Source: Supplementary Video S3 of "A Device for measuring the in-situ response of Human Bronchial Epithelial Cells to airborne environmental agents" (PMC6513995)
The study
The authors build a chamber (RTECE) with windows above and below the culture, so that airway cells can be filmed while aerosols are delivered to them. They use it to follow primary normal human bronchial epithelial cells, grown to a confluent layer at an air-liquid interface for 4–6 weeks, during and after exposure to cigarette smoke or to clean air.

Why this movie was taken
It is a sample control (clean air) recording for the cell motion measurements; a companion movie shows a smoke-exposed culture. The file number and supplement list identify it as the control; nothing printed in the frames states the treatment. Single panel, white-light oblique illumination, 20x objective, no fluorescent marker; grey levels are optical contrast that helps show cell boundaries. Images were acquired every 5 min for 12 h; the printed clock here runs from 5 to 595 min over 60 frames, about 10 min per frame. Field about 552 × 293 µm; scale bar 50 µm.

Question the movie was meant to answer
How much, if at all, do the cells move over many hours in clean air, together as a sheet or relative to each other?

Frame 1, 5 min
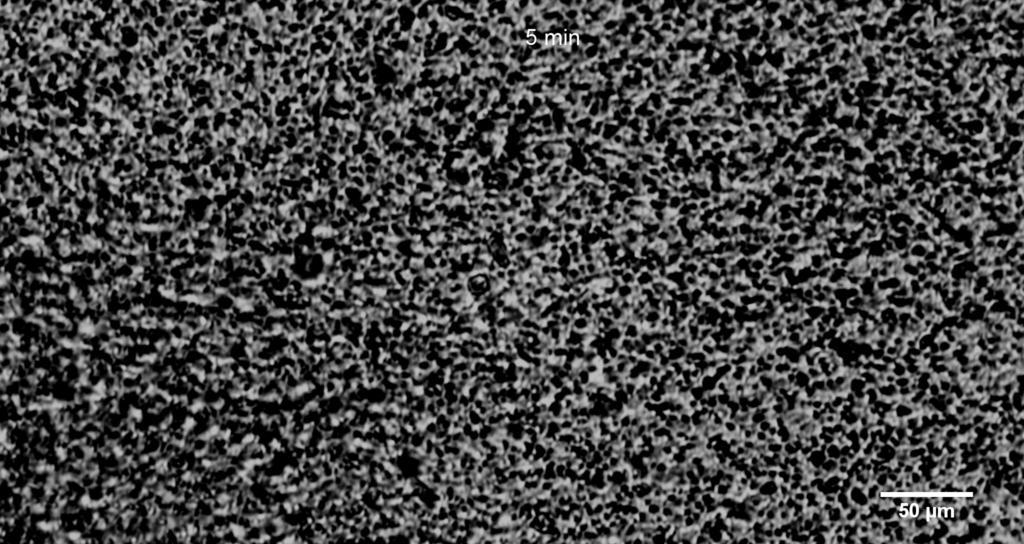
This is a human bronchial epithelium rebuilt in culture. After 4–6 weeks at an air-liquid interface, such cultures normally form a pseudostratified sheet. Basal cells hold the support and replace lost cells, secretory cells release mucus, and ciliated cells sweep it along. Tight junctions seal the cells against inhaled material, while adherens junctions and desmosomes couple each cell's cytoskeleton to its neighbours. In other work, mature, healthy bronchial layers are usually jammed: each cell is caged by its neighbours and rarely changes places, whereas injury or mechanical compression can set the sheet flowing (PMC7026004). The clean-air control asks how much motion remains without smoke, the baseline for judging a smoke response.

At 5 min the epithelium is confluent and densely packed. Dark profiles mostly 3–6 µm across, about one per 65 µm² and probably apical cell faces, are separated by a bright network across the field, with no wound or free edge to invite migration. Toward the lower left this mosaic gives way to smeared, sideways-stretched patches, perhaps from overlying mucus, beating cilia or uneven sheet height; defocus could look similar. A ring-like body about 10 µm wide near the centre may be a rounded cell or surface debris. Packing alone cannot show whether the cells are jammed; that needs their displacement over time.

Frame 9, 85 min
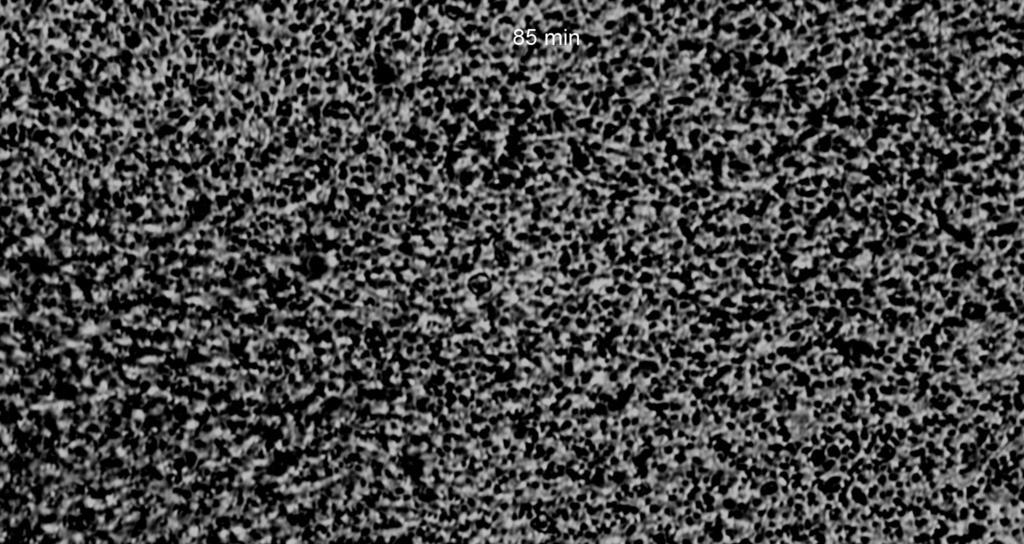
Most of the epithelium holds its arrangement over these 80 minutes, as expected if its cells are caged by their neighbours, but part of it already creeps. The typical profile that can be followed shifts by less than 1 µm, and the dark profile near the top by almost nothing. Toward the lower left the typical shift is about 1 µm, and about one profile in eight across the field moves more than 2 µm, nearly all of them toward the right. The large dark patches at lower right and left of centre move 2–3 µm the same way. About half of the movers have a nearly still neighbour within 10 µm, so they are not carried by a drift of the whole culture.

A rosette-like group beside the lower-right patch shifts with it and becomes less distinct. Cells could be edging past their neighbours, or two layers of this pseudostratified sheet could be seen through one another, one still and one creeping. No gap opens.

The central ring-like body stays put, so it is probably attached to the sheet or its support, since freely flowing mucus would have carried it away. The stretched patches at lower left persist, which favours a stable local difference over passing mucus.

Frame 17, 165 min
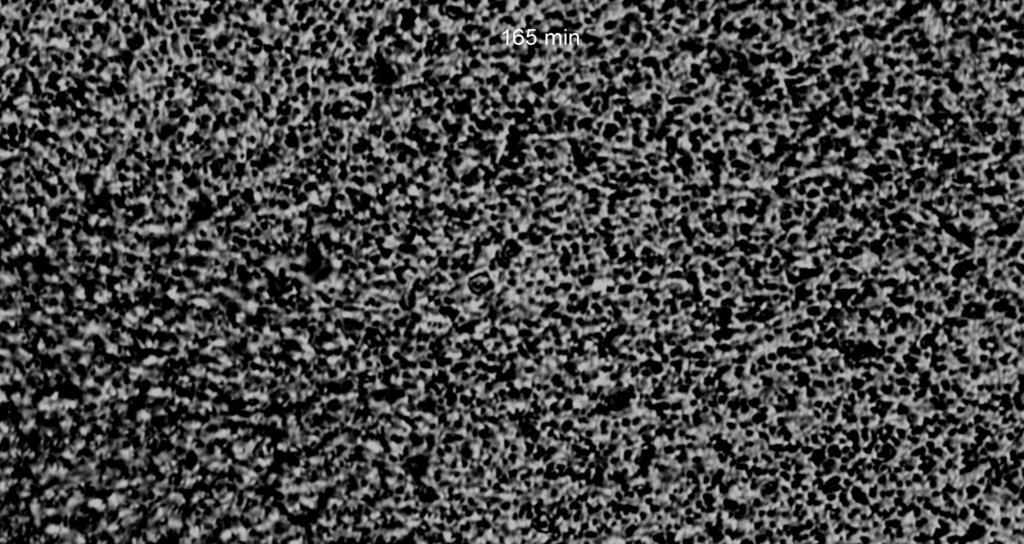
The epithelium continues to combine a still mosaic with a slow creep, now 160 minutes into the recording. The profile near the top and the central ring-like body have moved less than 1 µm since the start. The large dark patches at lower right and left of centre have each moved about 5 µm toward the right, close to 2 µm per hour. Profiles at lower left keep shifting the same way by about 1.3 µm in 80 minutes, while those at the lower-right corner hardly move. A rosette of small profiles left of centre survives, so the junctions there are probably holding its cells together.

The patch near the rosette also changes form, going from compact to elongated around 125 minutes and staying that way. Cortical tension could be reshaping an apical face, or an adjoining profile may have darkened and merged with it optically.

The texture of the sheet is as fine as it was at the start over nearly all of the field. A drifting focal plane is therefore a poor explanation for the creep so far, although slow movement of overlying material is still possible.

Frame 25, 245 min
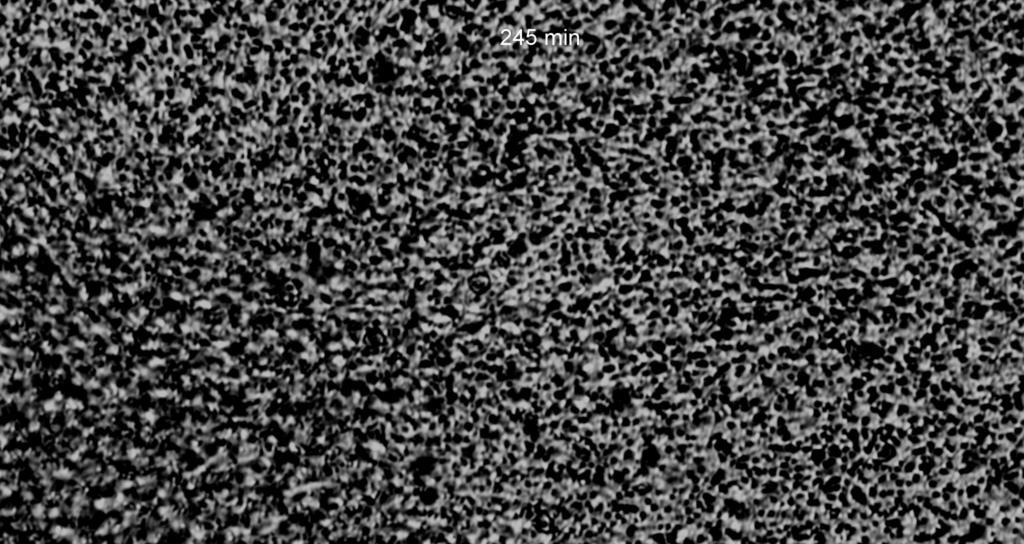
The epithelium still creeps unevenly after four hours. The lower-right dark patch has moved about 8 µm toward the right since the start, roughly a cell spacing, whereas most resolved profiles within about 25 µm of it have moved less than 1 µm. The patch is therefore sliding past its surroundings instead of travelling with them. It is larger than an ordinary profile, so it may be a group of cells, a pit or attached material, and I cannot tell which layer it lies in. The profile near the top and the central ring-like body remain within about 1 µm of their places.

On the left, a dark profile with bright marks resolves by about 205–215 minutes into a ring-like body roughly 10 µm across, which then stays put. A cell could be rounding up for division or extrusion, but I see neither outcome; attached surface debris coming into focus is also possible. Nearby, an oblique strand about 30 µm long emerges around 195 minutes and becomes clearer, and a shorter one appears farther left by 235 minutes.

These strands span several profiles, so they are probably anchored mucus, perhaps made from mucins released by secretory cells, though focus drift could also reveal existing strands.

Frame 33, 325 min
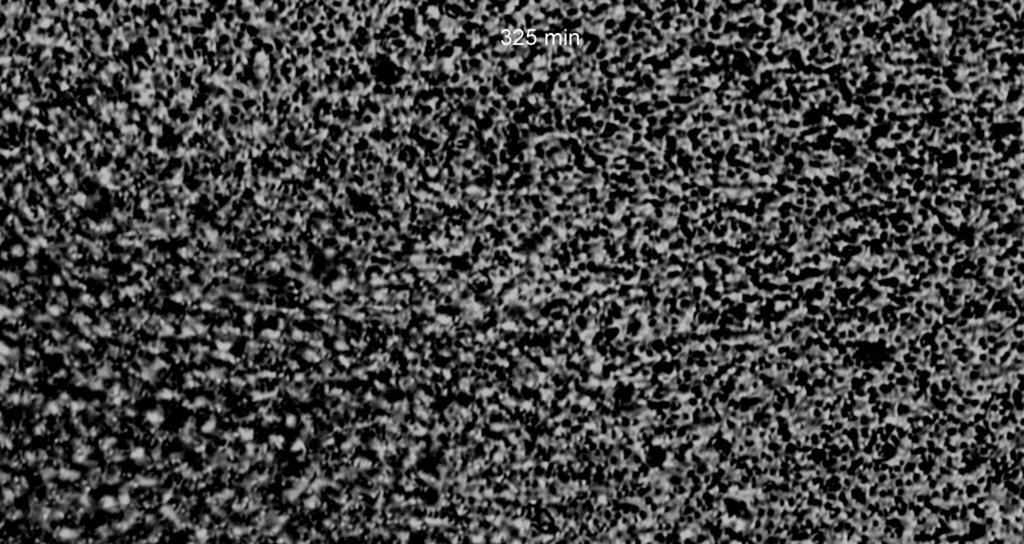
The epithelium's creeping patch at lower right now passes over its neighbours. It moved about 4 µm in these 80 minutes, its fastest stretch yet at roughly 3 µm per hour, and is 12 µm from where it began. A small round profile that had sat at its leading side in the same place from the start is no longer seen after about 285 min, as the patch reaches it. Resolved profiles just above stay within about 1 µm. Either cells are exchanging neighbours locally, or something at another height is sliding across the mosaic.

The second change is a loss of cell definition, which becomes clear at left and lower left after about 245 min and begins in the centre. The oblique strand becomes hard to trace by 325 min. The left ring-like body loses its rim from about 285–295 min, leaving bright spots in place, while the central ring changes contrast but remains recognisable where it was. Neither is seen to divide, leave the sheet or drift away.

Surface height, overlying fluid or focus could blur the left, and a shifting focal plane could both reveal and hide the strands, which weakens my reading of them as newly formed mucus. The creep began before this blurring, so the two need not share a cause.

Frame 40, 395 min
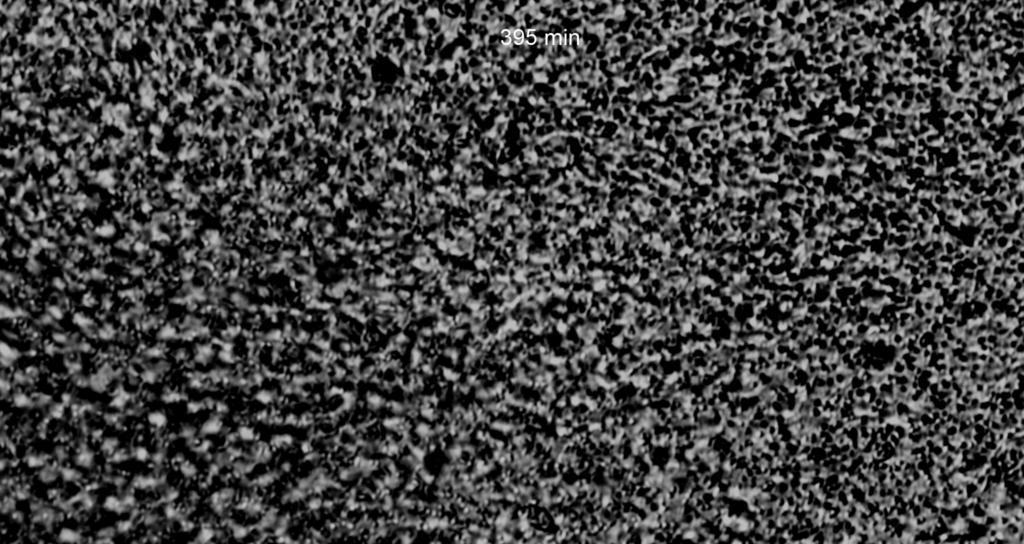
The epithelium keeps creeping through its lower centre and lower right while the top and the lower-right corner hold still. The lower-right dark patch moves another 2–3 µm, making about 15 µm since the start, and the fastest profiles at lower centre shift by nearly 4 µm in 70 minutes. Most of the clear movers go toward the right. The coarse, poorly resolved texture extends further across the centre, so fewer neighbours can be followed around these movers.

Within that zone, some features sharpen while others fade. A dark patch at lower centre becomes a compact profile by about 365–375 min while shifting a further 2 µm or so toward the right, and a hooked outline appears to its upper left. An oblique strand, tens of micrometres long, emerges near the centre from about 345 min, while the elongated dark profile at left loses its shape. The central ring-like body remains in place.

Cells might be reshaping their apical faces beneath anchored mucus, but this mixed gain and loss of detail also fits an uneven, slowly changing surface height or fluid layer, or a shifting focal plane. The fixed ring and top profile rule out simple drift of the whole field; they do not show whether the creep belongs to cells or to material over them.

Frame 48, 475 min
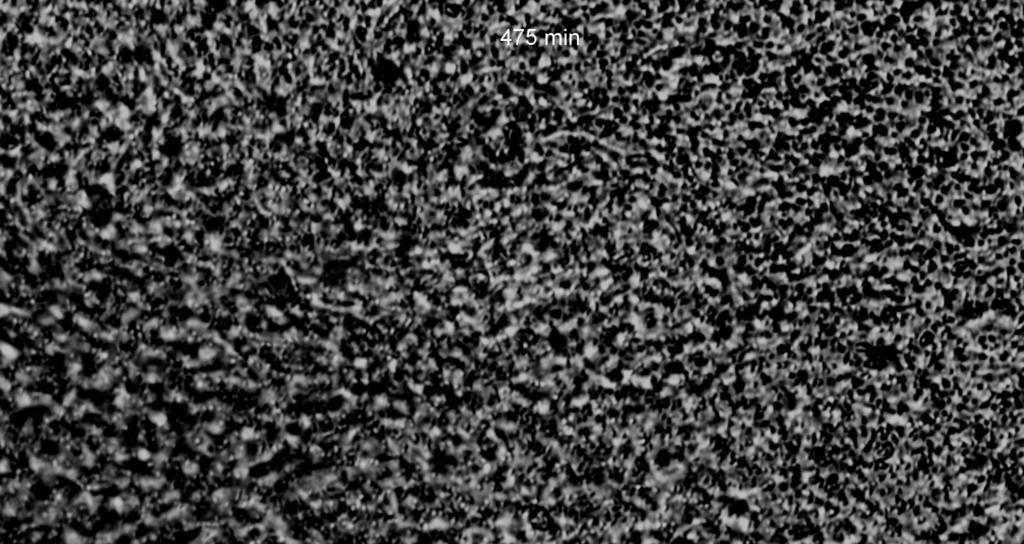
The epithelium's lower centre is now its most mobile part. Profiles there shift by a typical 1.4 µm and up to about 4 µm toward the right in these 80 minutes. The patch left of centre moves about 3 µm and the lower-right one about 2 µm, the latter becoming less distinct as it goes. The profile near the top and the lower-right corner barely move, and the cells on the right remain densely packed.

Detail also comes and goes. The compact profile at lower centre and the hooked outline fade over roughly the last 40 minutes, whereas a short strand and a dark profile left of centre sharpen from about 405–425 min. A curved strand at upper centre, only faintly traceable before, stands out by about 435–475 min. The hook's loss of definition gives no sign of a cell dividing or leaving.

Loss of cell definition began at left, crossed the centre and now reaches parts of the lower right. That progression fits a tilted or gently bowed sheet, or its fluid layer, slowly shifting relative to the focal plane, and mucus anchored over the cells could contribute. The mobile zone partly overlaps the blurred one, so I cannot say whether cells or an overlying layer are moving there.

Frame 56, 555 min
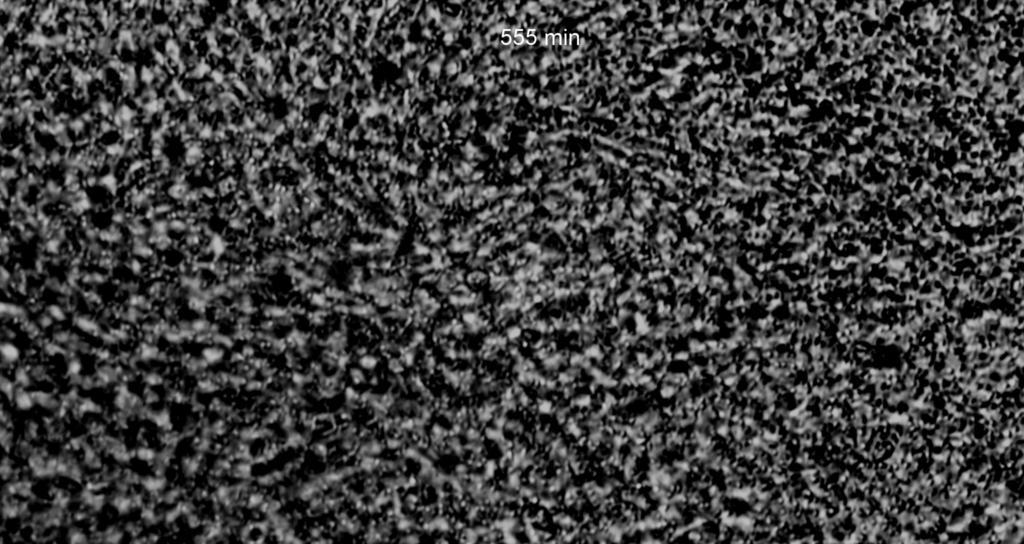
The epithelium is still creeping in the same uneven way, now more than nine hours into the recording. The large dark patches at lower right and left of centre each move nearly 3 µm further toward the right between 475 and 555 min, while the profile near the top and the lower-right corner stay where they were. Among profiles that move more than 2 µm, nearly nine in ten go the same way, so this is a directed creep and not random jostling.

A dark oblique slit, at least 20 µm long, emerges left of centre from roughly 475–495 min and then persists. It could be a furrow in the surface or a space between mucus strands. It does not widen, so I see no evidence that the junctions have torn. To its right, the central ring-like body sharpens into an eye-shaped outline in the place it has held since 5 min. A body that stays fixed for nine hours beside creeping profiles is probably anchored to a still layer or to the support.

Loss of cell definition continues over most of the field, with the upper right least affected, although the lower-right patch itself looks darker and more compact again. Uneven changes in surface height, fluid or focus fit this mixture.

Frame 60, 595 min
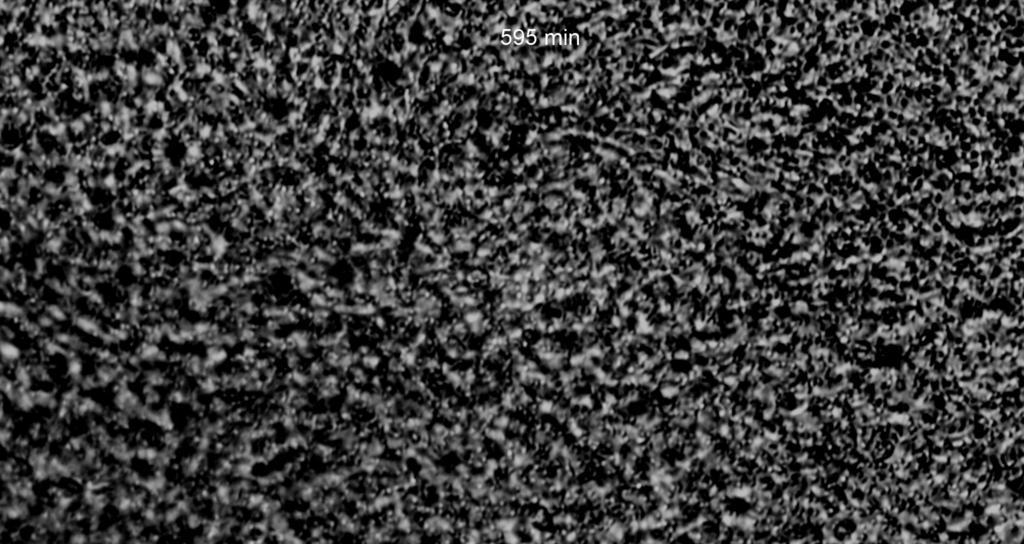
The epithelium ends the recording still creeping in parts. Over these last 40 minutes the lower-right dark patch moves about 2 µm, roughly 3 µm per hour, and the patch left of centre about 1 µm, while the typical profile elsewhere shifts by less than 0.5 µm toward the right. The oblique slit persists without clear widening, which makes a progressive tear in the junctions less likely.

The curved strand at upper centre is still present, perhaps anchored mucus or a surface crease. The central ring-like body loses some contrast but remains where it has been throughout.

Over nearly ten hours, then, junctional coupling and crowding probably keep most cells in place, yet a minority of profiles creep toward the right, and the lower-right patch has travelled about 22 µm past neighbours that hardly moved. This clean-air culture is therefore quiet but not motionless, and that is the baseline for smoke. The conclusion rests on landmarks that stay resolvable. Whether the moving profiles are surface cells, cells in another layer or attached material is unknown, and movements of single cells in the blurred regions remain unmeasured.

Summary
The epithelium is a crowded sheet in which most cells stay in place while a minority of profiles creep slowly. Junctions, cortical actomyosin and attachment to the support normally hold such cells among their neighbours. At 5 min the cells form a continuous mosaic, and no wound or gap opens by 595 min.

Over any 80 minutes the typical profile that can be followed shifts about 1 µm. Between 12 and 29% move more than 2 µm, and more than four in five of these go toward the right. The lower-right dark patch moves about 22 µm between 5 and 595 min and a patch left of centre about 19 µm, although the latter changes shape. A profile near the top moves about 2 µm, and a central ring-like body stays fixed throughout.

From about 245 min, cell outlines at lower left become coarse. This loss spreads across the centre and reaches the lower right by about 475 min, while the upper right is nearly spared. Surface height, fluid or focus may contribute.

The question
The movie answers this partly. Most of the sheet is nearly still, but creep of roughly 2 µm per hour runs through the lower left, lower centre and parts of the right. It is relative motion and not only collective: through at least 325 min, most resolved profiles around the lower-right patch move about 1 µm or less while it slides past, and one small profile is no longer seen once the patch reaches it. The fixed ring and top profile rule out drift of the whole field. Creep is already present before 165 min, when texture is unchanged, so focus drift alone is a poor explanation, although under oblique light it could shift features sideways later. The movie cannot show whether neighbours truly exchange or one layer slides over another.

For scale, untreated bronchial layers in another study had a root-mean-square displacement of about 0.8 µm in 3 h, against about 6 µm after irradiation (PMC7026004). Profiles followed here have about 2–3 µm, by a different measure. In the companion smoke recording the image pattern shifts about ten times faster or more through most of its hours. That is one culture each, and drift of that field has not been excluded.

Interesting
First, moving and still profiles are interspersed: early on, about half of those moving more than 2 µm in 80 minutes have a nearly still neighbour within 10 µm. Cells may be threading between neighbours, basal and luminal cells may move at different rates, or surface material may slide over a still mosaic. I am confident of the relative displacement and unsure of the layer. Sparse fluorescent labelling of membranes, beads fixed to the support and focal stacks would separate these.

Second, several dark patches larger than typical profiles persist for hours. The lower-right one covers about 190 µm², some three times the area available per profile. They could be pits, unusual cells, clusters or attached material. Staining the same field for ciliated, secretory and basal markers, with ZO-1 for junctions, would identify them.

Third, coarsening spreads from the left while curved or oblique strands appear, including one at upper centre that stands out by about 435–475 min and is still visible at 595 min. Accumulating mucus or altered surface fluid is possible; my confidence is low because focus could explain both. Labelled MUC5AC and MUC5B, surface-height imaging and a gentle apical wash would test it.

